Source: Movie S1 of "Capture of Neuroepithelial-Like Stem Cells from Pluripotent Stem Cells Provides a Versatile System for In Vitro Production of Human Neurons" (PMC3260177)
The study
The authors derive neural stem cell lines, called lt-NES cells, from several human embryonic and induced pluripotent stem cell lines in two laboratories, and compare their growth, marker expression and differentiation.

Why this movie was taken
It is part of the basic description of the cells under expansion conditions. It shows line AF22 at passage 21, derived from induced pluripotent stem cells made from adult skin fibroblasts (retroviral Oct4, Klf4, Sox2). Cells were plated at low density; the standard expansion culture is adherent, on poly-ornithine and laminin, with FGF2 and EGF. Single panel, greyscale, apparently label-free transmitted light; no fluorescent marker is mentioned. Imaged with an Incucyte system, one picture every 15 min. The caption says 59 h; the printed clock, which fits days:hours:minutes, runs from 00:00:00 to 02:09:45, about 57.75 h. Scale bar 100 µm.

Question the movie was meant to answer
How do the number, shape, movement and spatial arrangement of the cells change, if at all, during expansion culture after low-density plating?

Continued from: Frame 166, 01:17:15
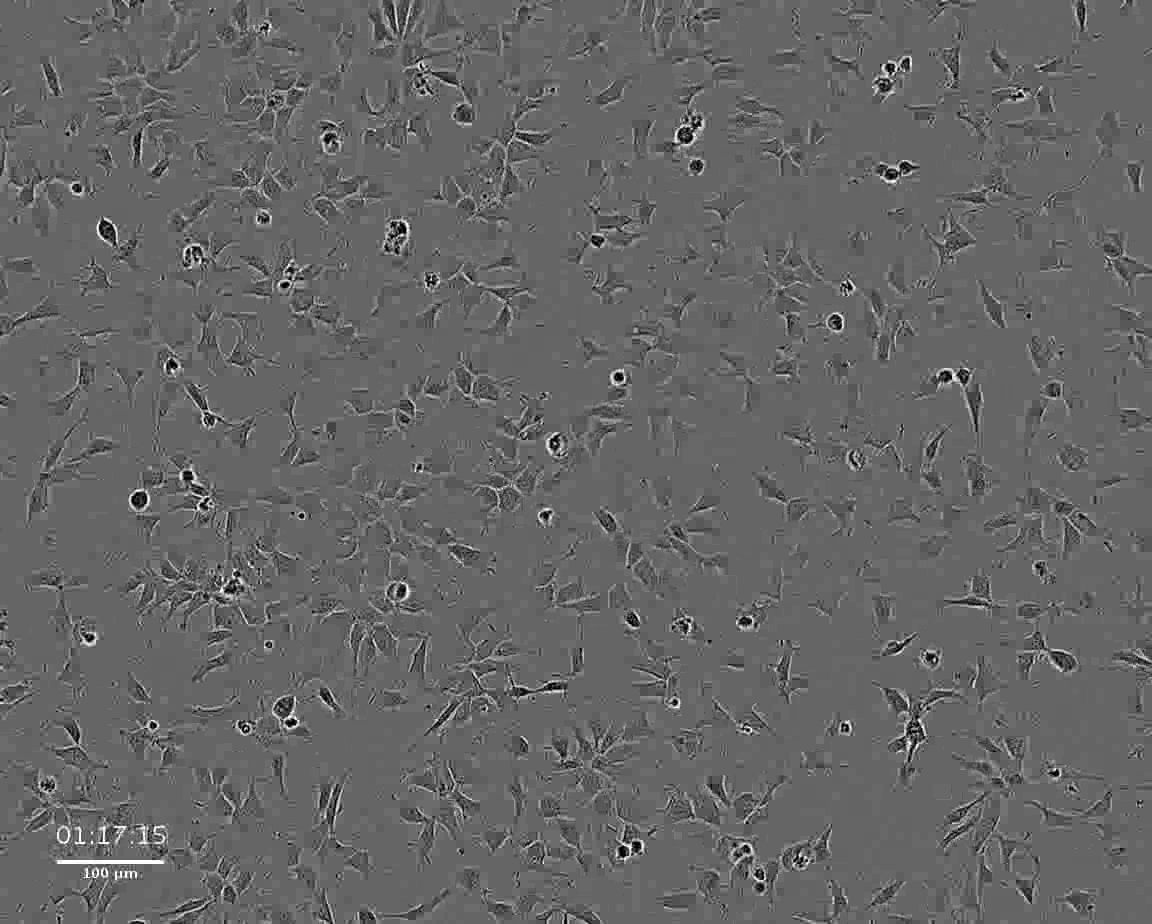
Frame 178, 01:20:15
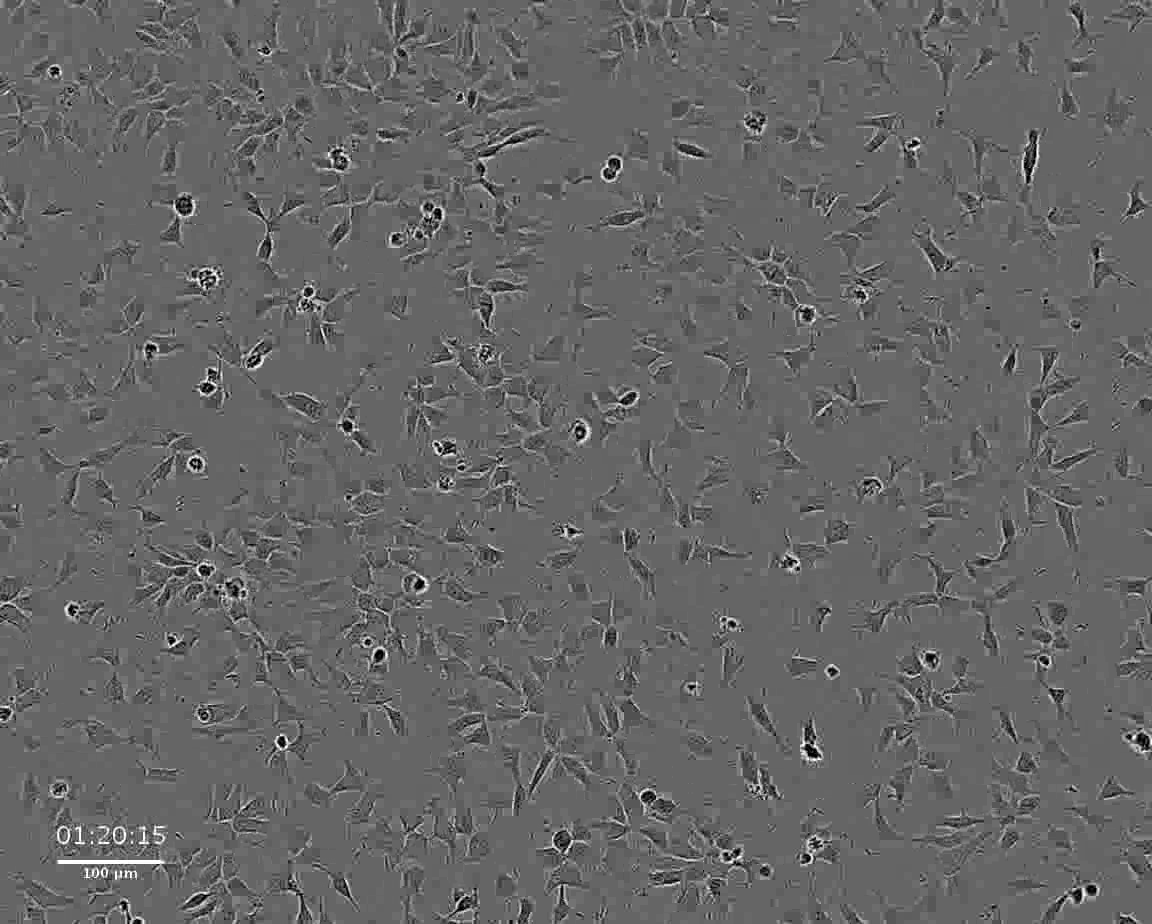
The cells are still dividing while many of their radial contacts turn over within an hour or two, and deaths now run alongside. Just right of the lower-left hub, a tight round pair appeared at 01:17:45 and had flattened by 01:18:15, as expected of daughters rebuilding focal adhesions. Left of centre, two neighbouring cells rounded and both became pairs at 01:20:00; by 01:20:15 flat cells splayed from one of those sites, so daughters may be seeding a new radial group. Another pair is now visible near the upper centre. The dark body beside the hub has stayed rounded for at least eight hours, so it is almost certainly not in mitosis.

The lower-left hub has barely moved, though its arms changed. By contrast, the low central star kept its form until about 01:19:15, then opened into a looser fan. Another star gathered around small bright bodies in the upper left by 01:18:45 and has since thinned, so traction probably outpulls young cadherin contacts.

Further up, a compact granular body has broken into several small round pieces, suggesting apoptosis. Growth is therefore births minus some loss, and the left side remains denser than the right.

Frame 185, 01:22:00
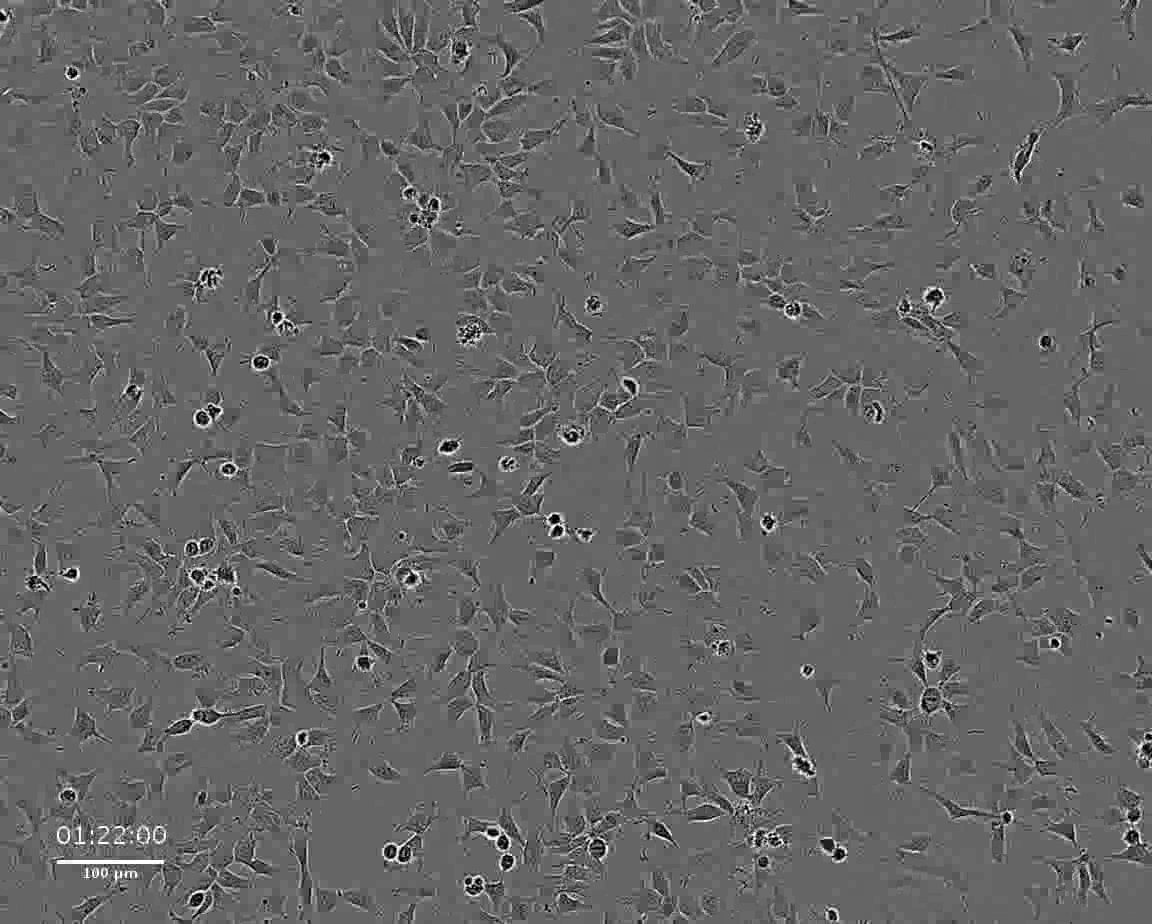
The cells are completing several divisions while a new radial community settles. Just below mid-field, a smooth round cell at 01:21:00 had become two by 01:21:30, and the pair is still rounded at 01:22:00, so cleavage was faster than re-adhesion. The upper-central pair flattened by about 01:21:00, probably as its daughters rebuilt integrin adhesions. At the lower-left hub a broad cell lay at its edge at 01:21:45 and a small round pair sits there now, again suggesting division near a centre, though arrival from elsewhere is possible.

Left of centre, several wedge-shaped cells have kept their tips together since about 01:20:15, at a spot where a cell had divided 15 minutes earlier, so daughters and neighbours may have been held together from the start. A small dark body sat at their meeting point from 01:20:30 to about 01:21:15, but the cells still converge there now that it is no longer visible. Any trapped body is thus not needed to keep the tips together, as cell–cell adhesion would predict. Apical polarity remains unproven.

The dark body beside the lower-left hub is still rounded after about ten hours, and the upper-left fragments have not re-spread, as expected for dying cells.

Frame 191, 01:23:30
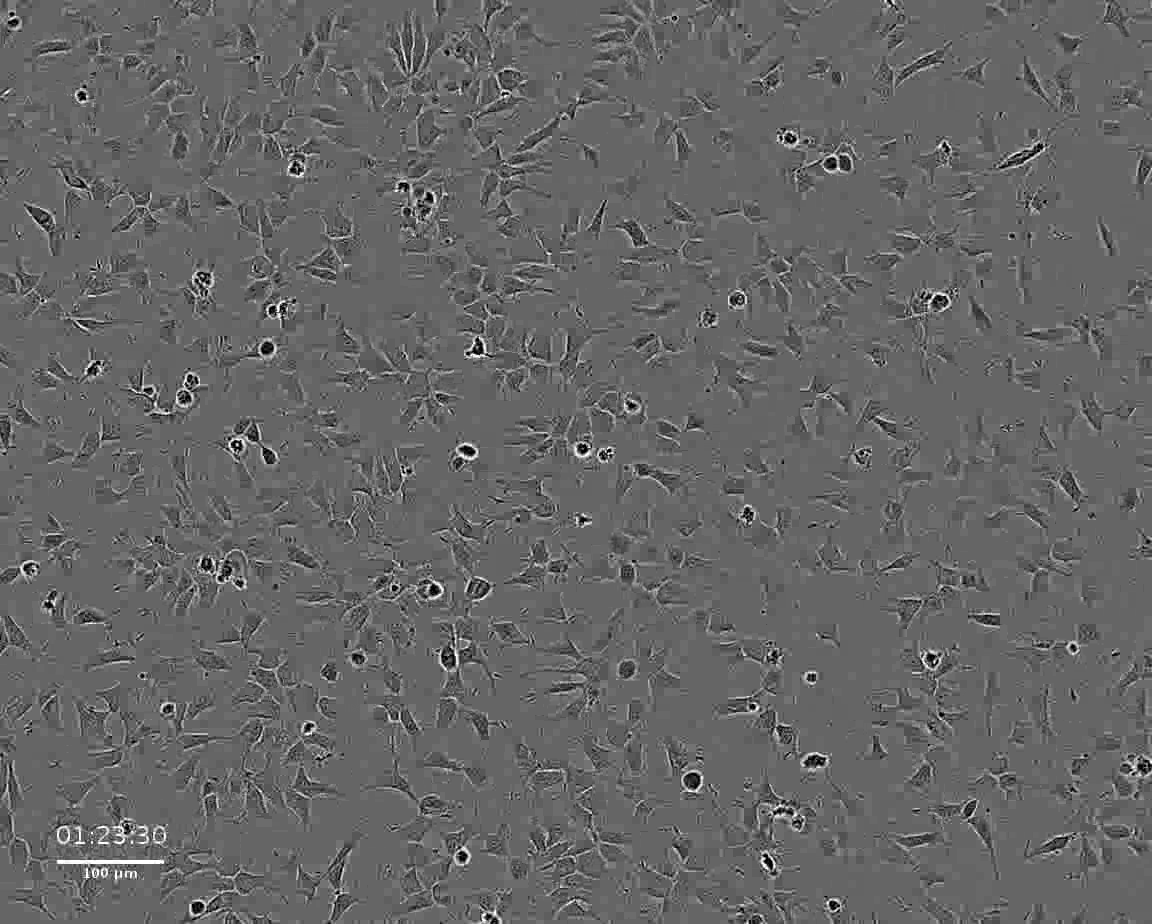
The cells are dividing in several places at once, and the slow step varies between daughters. Near the upper centre and just right of mid-field, two smooth cells rounded by 01:22:30, became tight pairs by 01:22:45 and had largely flattened by 01:23:00. The pair just below mid-field, already split at 01:21:30, took until about 01:22:45 to re-spread, leaving a knobbly neighbour that did not. Cleavage thus seems uniformly fast, while rebuilding integrin adhesions probably depends on local laminin and neighbours. Fresh round pairs and single round cells, including one right of the upper centre and one low in the field, suggest proliferation continues.

Radial groups mostly hold over this interval. A low central fan keeps its cells converging on one side throughout, and the debris-free star left of centre still radiates, so tip adhesion can outlast crawling for a couple of hours. The round pair against the lower-left hub has dispersed, as daughters would. The dark body nearby remains rounded after more than eleven hours, reinforcing its non-mitotic reading.

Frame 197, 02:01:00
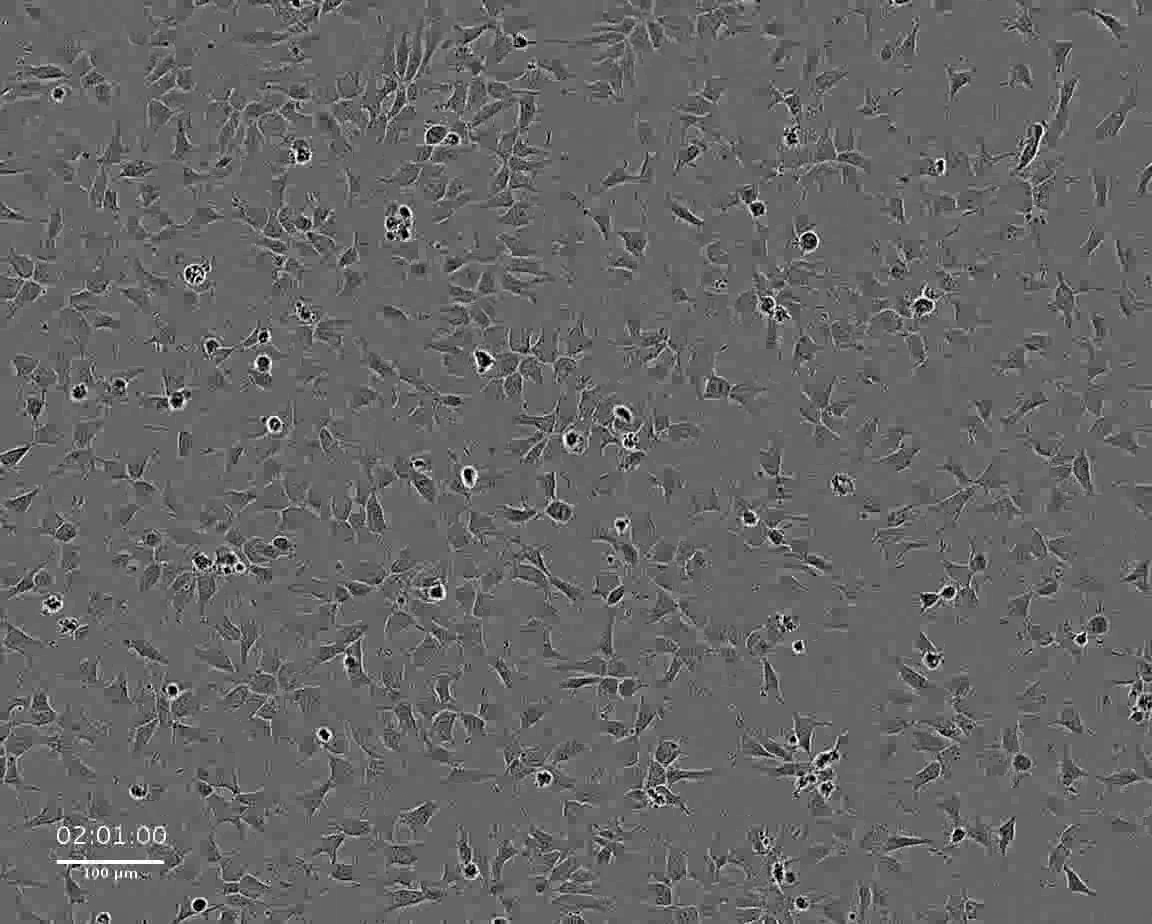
The cells are renewing their radial groups while divisions and probable deaths continue around them. Beside the lower-left hub, a cell rounded by 02:00:30 and was a tight pair at 02:00:45, and one daughter still looks rounded, so this hub keeps acquiring divisions at its edge. The round pair in the upper right had largely flattened by 02:00:00, as expected of daughters rebuilding adhesions, and an unequal round pair newly visible in the upper centre may be another division.

The low central fan compacted around a smooth round neighbour by 02:00:00, but only a few long cells and two compact ones remain, so its contacts were again short-lived. By contrast, a small star right of centre, with no bright body at its hub, has held throughout, further evidence that cell adhesion can organise these groups without debris.

In the lower right, elongated cells gathered around bright, knobbly bodies by about 02:00:30. Those bodies are probably dying, so both kinds of centre occur.

Even an apparent cleavage does not guarantee visible success: the large smooth cell low in the field looked two-lobed at 02:00:00, as if just divided, but was a knobbly patch by 02:00:30, either blebbing during re-spreading or dying. The upper-left fragments remain rounded, and overall density has not clearly changed.

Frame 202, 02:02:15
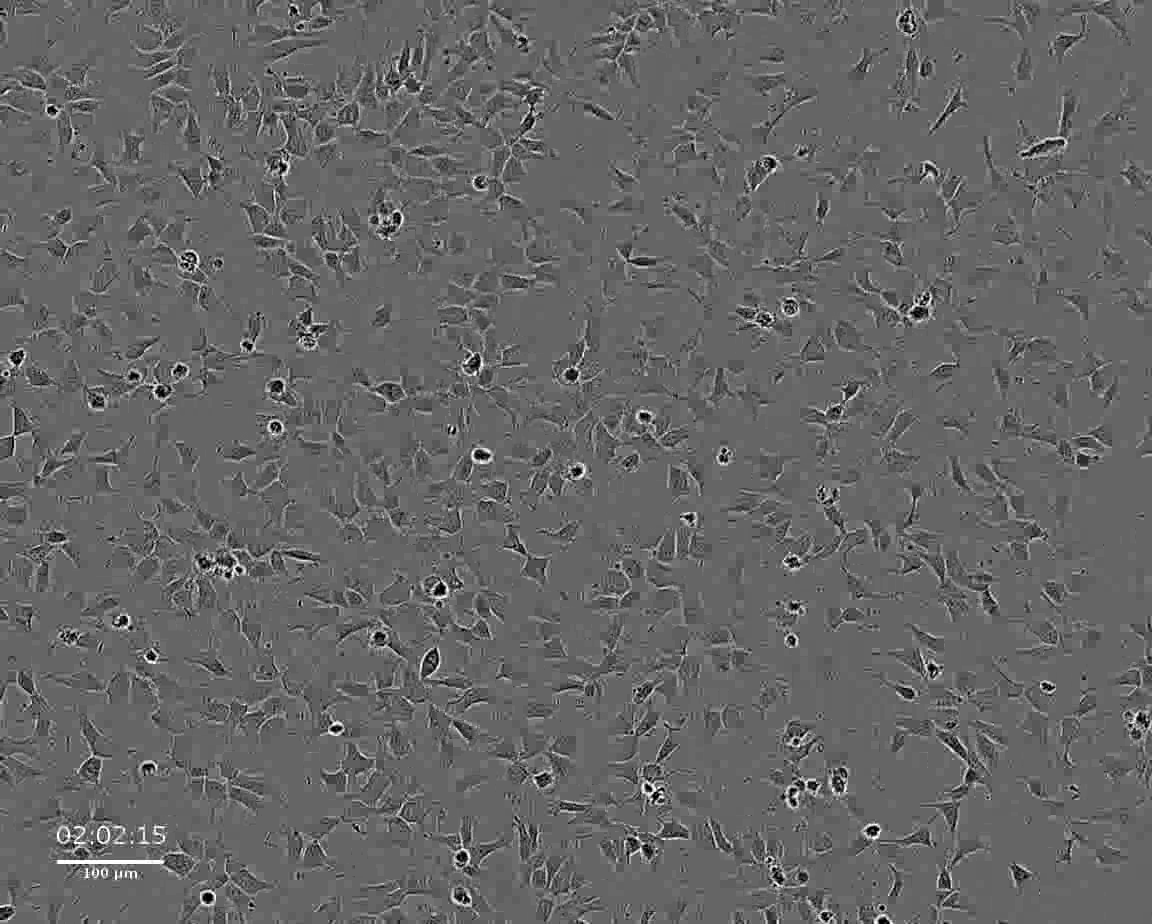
The cells are still cycling, and one division can be followed almost from flat to flat. Just right of the upper centre, a flat cell rounded by 02:01:15, was a pair by about 02:01:45 and had re-spread by 02:02:15, again about an hour for cortical stiffening, cleavage and integrin re-adhesion. The unequal upper-central pair was probably not sister cells: the larger flattened within 15 minutes while the smaller stayed round and drifted away.

Radial contacts differ in lifetime. Right of centre, three compact, tapering cells met as a tripod at 02:01:30 and had lost that form by 02:01:45, so early tip contacts can be very brief. The small debris-free star nearby has loosened, and elongated cells have left the knobbly bodies in the lower right. The group around a bright body low in the centre persists, suggesting that this hub anchors its neighbours, though perhaps only as trapped debris. Births and probable losses continue without a clear density change.

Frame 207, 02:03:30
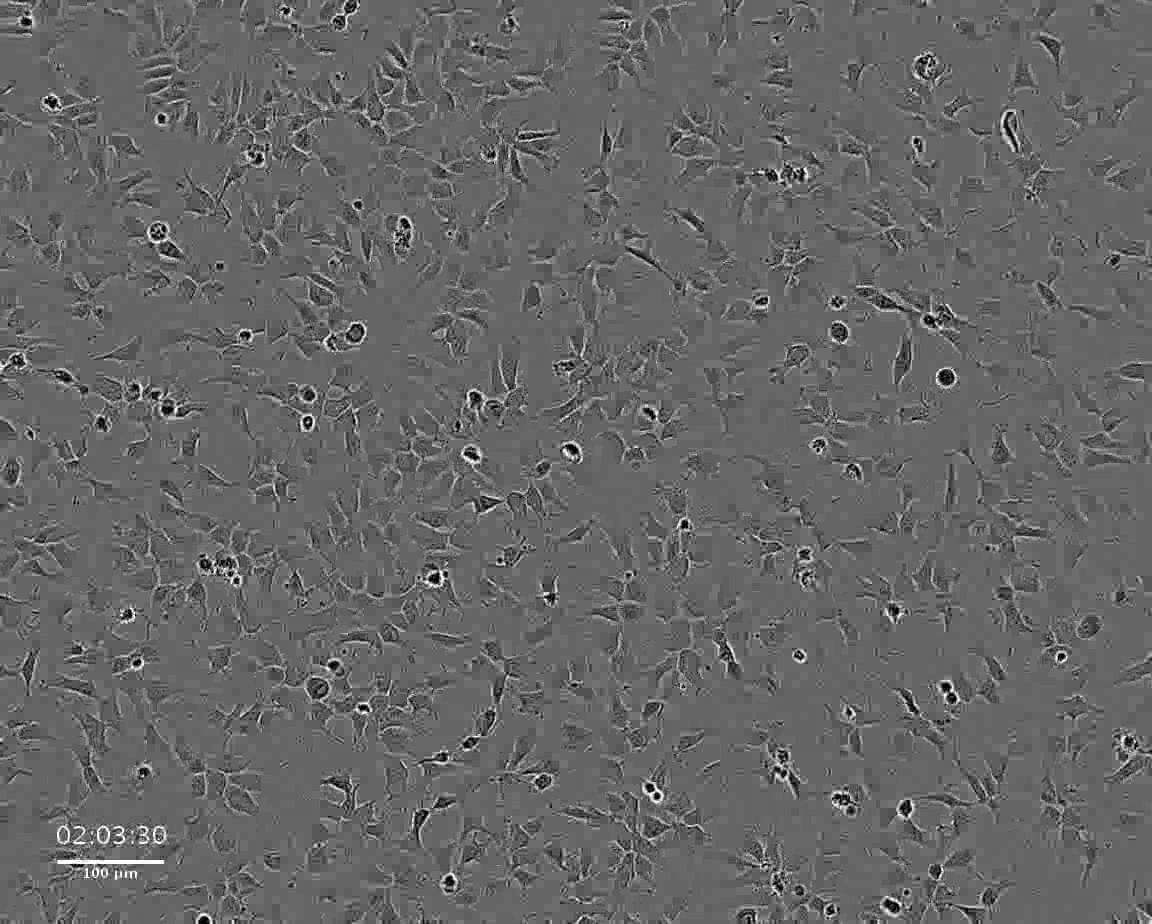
The cells keep reshaping their contacts within minutes, and several round up with different outcomes. Near mid-field, a spindle cell withdrew its processes and became a smooth sphere by 02:03:00, then two bodies stacked end to end at 02:03:15; by 02:03:30 one was already spreading while the other stayed small and dark. This is most simply a division whose daughters re-adhere at different speeds. Two bright round cells in the upper middle have stayed rounded and undivided throughout, already longer than the divisions of an hour or less seen earlier, so they are delayed or dying. A tight pair at lower right looks newly divided, and smooth round cells at upper right and lower left may be entering mitosis.

Left of the lower centre, long arms met in a star at 02:03:00 but drew out into a chain of spindle cells by 02:03:15, as if traction had pulled cells along their junctions. The knobbly bodies at lower right regrouped repeatedly, probably loose and tugged by crawling neighbours, whereas the lower-left granular hub held its place. Density is not clearly changed.

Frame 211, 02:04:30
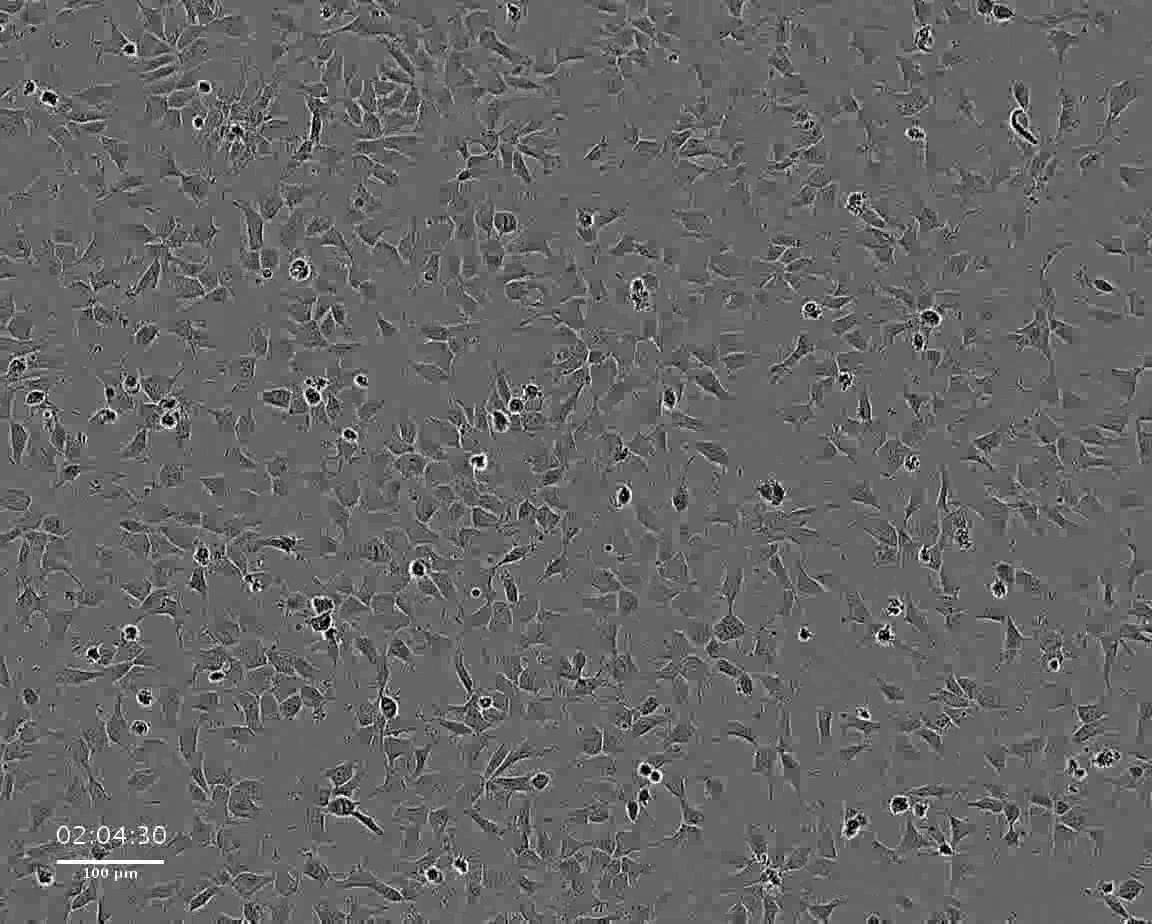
The cells keep cycling and regrouping, but several rounded ones now look as if they are failing. Near mid-field, two bright round cells stay rounded for the whole hour without cleaving, one drifting toward the lower right, which suggests weak adhesion or death. The small round pair low in the centre also has not re-spread, unlike earlier daughters. Near the upper-right edge, a large knobbly body ends smaller and brighter, which fits blebbing and shrinkage. By contrast, the smooth round cell in the right half, lower down, had gone by 02:03:45, leaving only flat cells; it probably re-spread within 15 minutes, perhaps after a cleavage that fell between pictures.

Beside the lower-left hub, a smooth cell rounded by 02:03:45 and gave way to two compact, elongated cells side by side by 02:04:15, probably daughters, though cleavage itself was not caught. The lower-right pair has given way to flat cells, supporting division.

The bodies at that hub have spread apart, so even this anchor can loosen. Meanwhile, elongated cells now converge on a granular centre at upper left, probably through tip adhesion and traction. Density shows no clear change.

